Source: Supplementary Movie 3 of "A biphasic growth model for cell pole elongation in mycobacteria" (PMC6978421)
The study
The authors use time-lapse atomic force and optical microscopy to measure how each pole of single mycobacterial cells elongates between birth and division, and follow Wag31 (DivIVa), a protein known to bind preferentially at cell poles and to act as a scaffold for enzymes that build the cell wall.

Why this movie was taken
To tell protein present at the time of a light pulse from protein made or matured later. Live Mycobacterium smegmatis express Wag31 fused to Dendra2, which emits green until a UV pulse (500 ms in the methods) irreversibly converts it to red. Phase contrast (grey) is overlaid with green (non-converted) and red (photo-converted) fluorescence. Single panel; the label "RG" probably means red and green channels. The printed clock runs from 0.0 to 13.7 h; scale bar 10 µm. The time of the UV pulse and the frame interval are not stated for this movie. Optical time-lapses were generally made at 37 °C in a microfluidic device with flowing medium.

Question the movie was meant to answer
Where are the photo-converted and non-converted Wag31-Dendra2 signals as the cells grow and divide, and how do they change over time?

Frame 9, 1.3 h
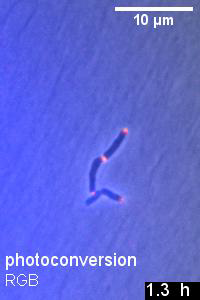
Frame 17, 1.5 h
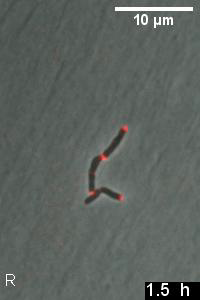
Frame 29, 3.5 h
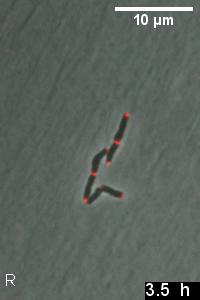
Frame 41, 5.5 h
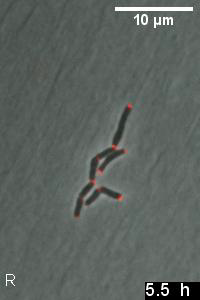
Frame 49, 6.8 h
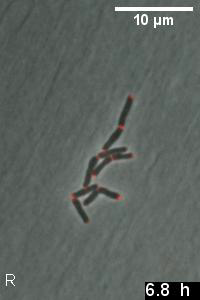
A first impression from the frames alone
A persistent old pole is rebuilt almost entirely from newer Wag31. Seen: the continuously inherited outer pole falls to about a tenth of its marked signal yet carries strong non-converted Wag31 at 13.7 h, like nearly all growing poles and division sites. The stalled pole keeps about half under the same light, so bleaching is insufficient. Inference: a scaffold expected to be a stable landmark keeps its position while its molecules are replaced. If confirmed, pole age would be remembered by structure or partners rather than by retained Wag31. The final display may scale the two channels differently, and some protein may have escaped the pulse.

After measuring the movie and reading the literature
Long-lived bacterial pole swaps in newer scaffold protein
In one growing mycobacterial family, the two outer tips followed for 12 hours lost most of their original labelled Wag31 (about 11% and 16% remained) yet end bright with unlabelled Wag31, a replacement the authors already report.

Does the oldest, continuously inherited pole of a growing mycobacterial lineage keep its original Wag31 scaffold? First, what cannot be tested: green is not displayed from 1.5 to 13.5 h, no raw two-channel data exist, and nothing separates exchange from addition or local degradation.

The observation holds at 2 of 2 growing outer poles followed. The top pole's converted signal falls from 3446±300 to 364±97, leaving 10.6%, still above background. A second, younger outer pole falls to about 16%, less securely measured. Both are green at 13.7 h. The one non-growing pole keeps about 66%, more than the 'half' first reported, and its red/green ratio is about twelve times that of the top pole in the same image. Bleaching or channel gain alone does not explain that contrast.

The mechanism is inferred and ordinary. Growing-cell area rises about tenfold, and summed spot red stays near constant until about 7.5 h while area more than doubles, so label is mostly moved and shared among septa and poles. In Movie 2, 2 of 2 inherited poles keep or raise total Wag31-GFP, so such poles can be refilled. That the late green is newly made is likely but unproven: green was low before the pulse and later marks about 46 foci.

Several results limit this. The top pole does not simply follow dilution: it holds about twice the predicted red at frames 60-65 and matches only at the end, and the lower pole ends above prediction. Summed spot red falls after frame 58, so later conservation is not shown. Green fell about 12-fold before the pulse, probably by bleaching, so red may label only a minority of old protein. All values come from compressed 8-bit images of one microcolony.

The first reader's wider inference, that pole age is remembered by structure or partners, is untested here, and 'almost entirely' assumes constant pole totals and known gains.

The source paper reports the substance: converted Wag31 leaves old poles, unconverted Wag31 accumulates at old and new poles, old-pole totals stay roughly constant, redistribution continues over generations with this movie cited, and non-dividing cells serve as the bleaching control. Fig. 5 and Supplementary Fig. 8 show it. Pole-to-septum movement of DivIVA was shown earlier with Dendra2 in B. subtilis. What remains new is only a rough number for two poles. The finding is real and already published.

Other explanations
1. Red photobleaching: at most about one third of the loss if the single stalled pole is representative (66% kept). As main cause 3%.
2. Unconverted protein that escaped the pulse: cannot be measured. Green index at the top pole was 952 just before the pulse; frame 17 (-137) does not display green, and the RGB pulse image still has G of 112-116 at the spots. It would need to stay undiluted and supply about 46 green foci. As main source of late green 5%.
3. Separate display gain on the last image: may exaggerate green, but cannot produce the red loss or the 12-fold red/green difference between poles within one image. As sole cause 3%.
4. Dark, bleached old Wag31: if the pre-pulse green fall is bleaching, red labels only a minority of old molecules. The percentages survive only if dark and red molecules behave alike (untested).
5. Selective degradation at the old pole: not required at the end point, not excluded; 6%.
6. Focus: single-frame scatter is real (frames 84-85 at the lower pole read 0), but the trend spans about 70 frames and the stalled pole does not follow it; 2%.

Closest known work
Nearest: PMC6978421 (source; opened, selected passages and figures): same strain, movie, control and explanation. Left over: only a rough number for two inherited poles over 12 h.
PMC3927310 (Bach 2014; opened): B. subtilis DivIVA-Dendra2, PA-GFP and FRAP show pole-to-septum movement, with recovery almost identical under synthesis block. Same method and principle; differs in species, minutes time scale, and no old pole followed for generations.
PMC8872289 (opened): FRAP and single-particle tracking of DivIVA in C. glutamicum and B. subtilis; scaffold thought stable has mobile fractions; no generation-scale replacement.
PMC10714820 (opened): mCherry-DivIVA redistribution in M. smegmatis, altered by ParA and PapM; no photoconversion passage matched.
PMC12393619, PMC12097788, PMC3297577 (opened by keyword): no match for FRAP/turnover terms.
PMC6644302: search result only.

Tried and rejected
My earlier claim that old-pole red decays 'at nearly the same rate' as growth was withdrawn after the window-by-window test. Fluorescence tracking of the lower pole jumped to another cell by frame 86, so its printed 3% was discarded and replaced by tip-based values. Threshold-free colony red was too noisy as a conservation test. A drop in clipped red at frames 58-62 had no lasting match in the stalled pole or background, so no clear rescaling was established. R-G fails as a green index at the red stalled pole; G-B was used.

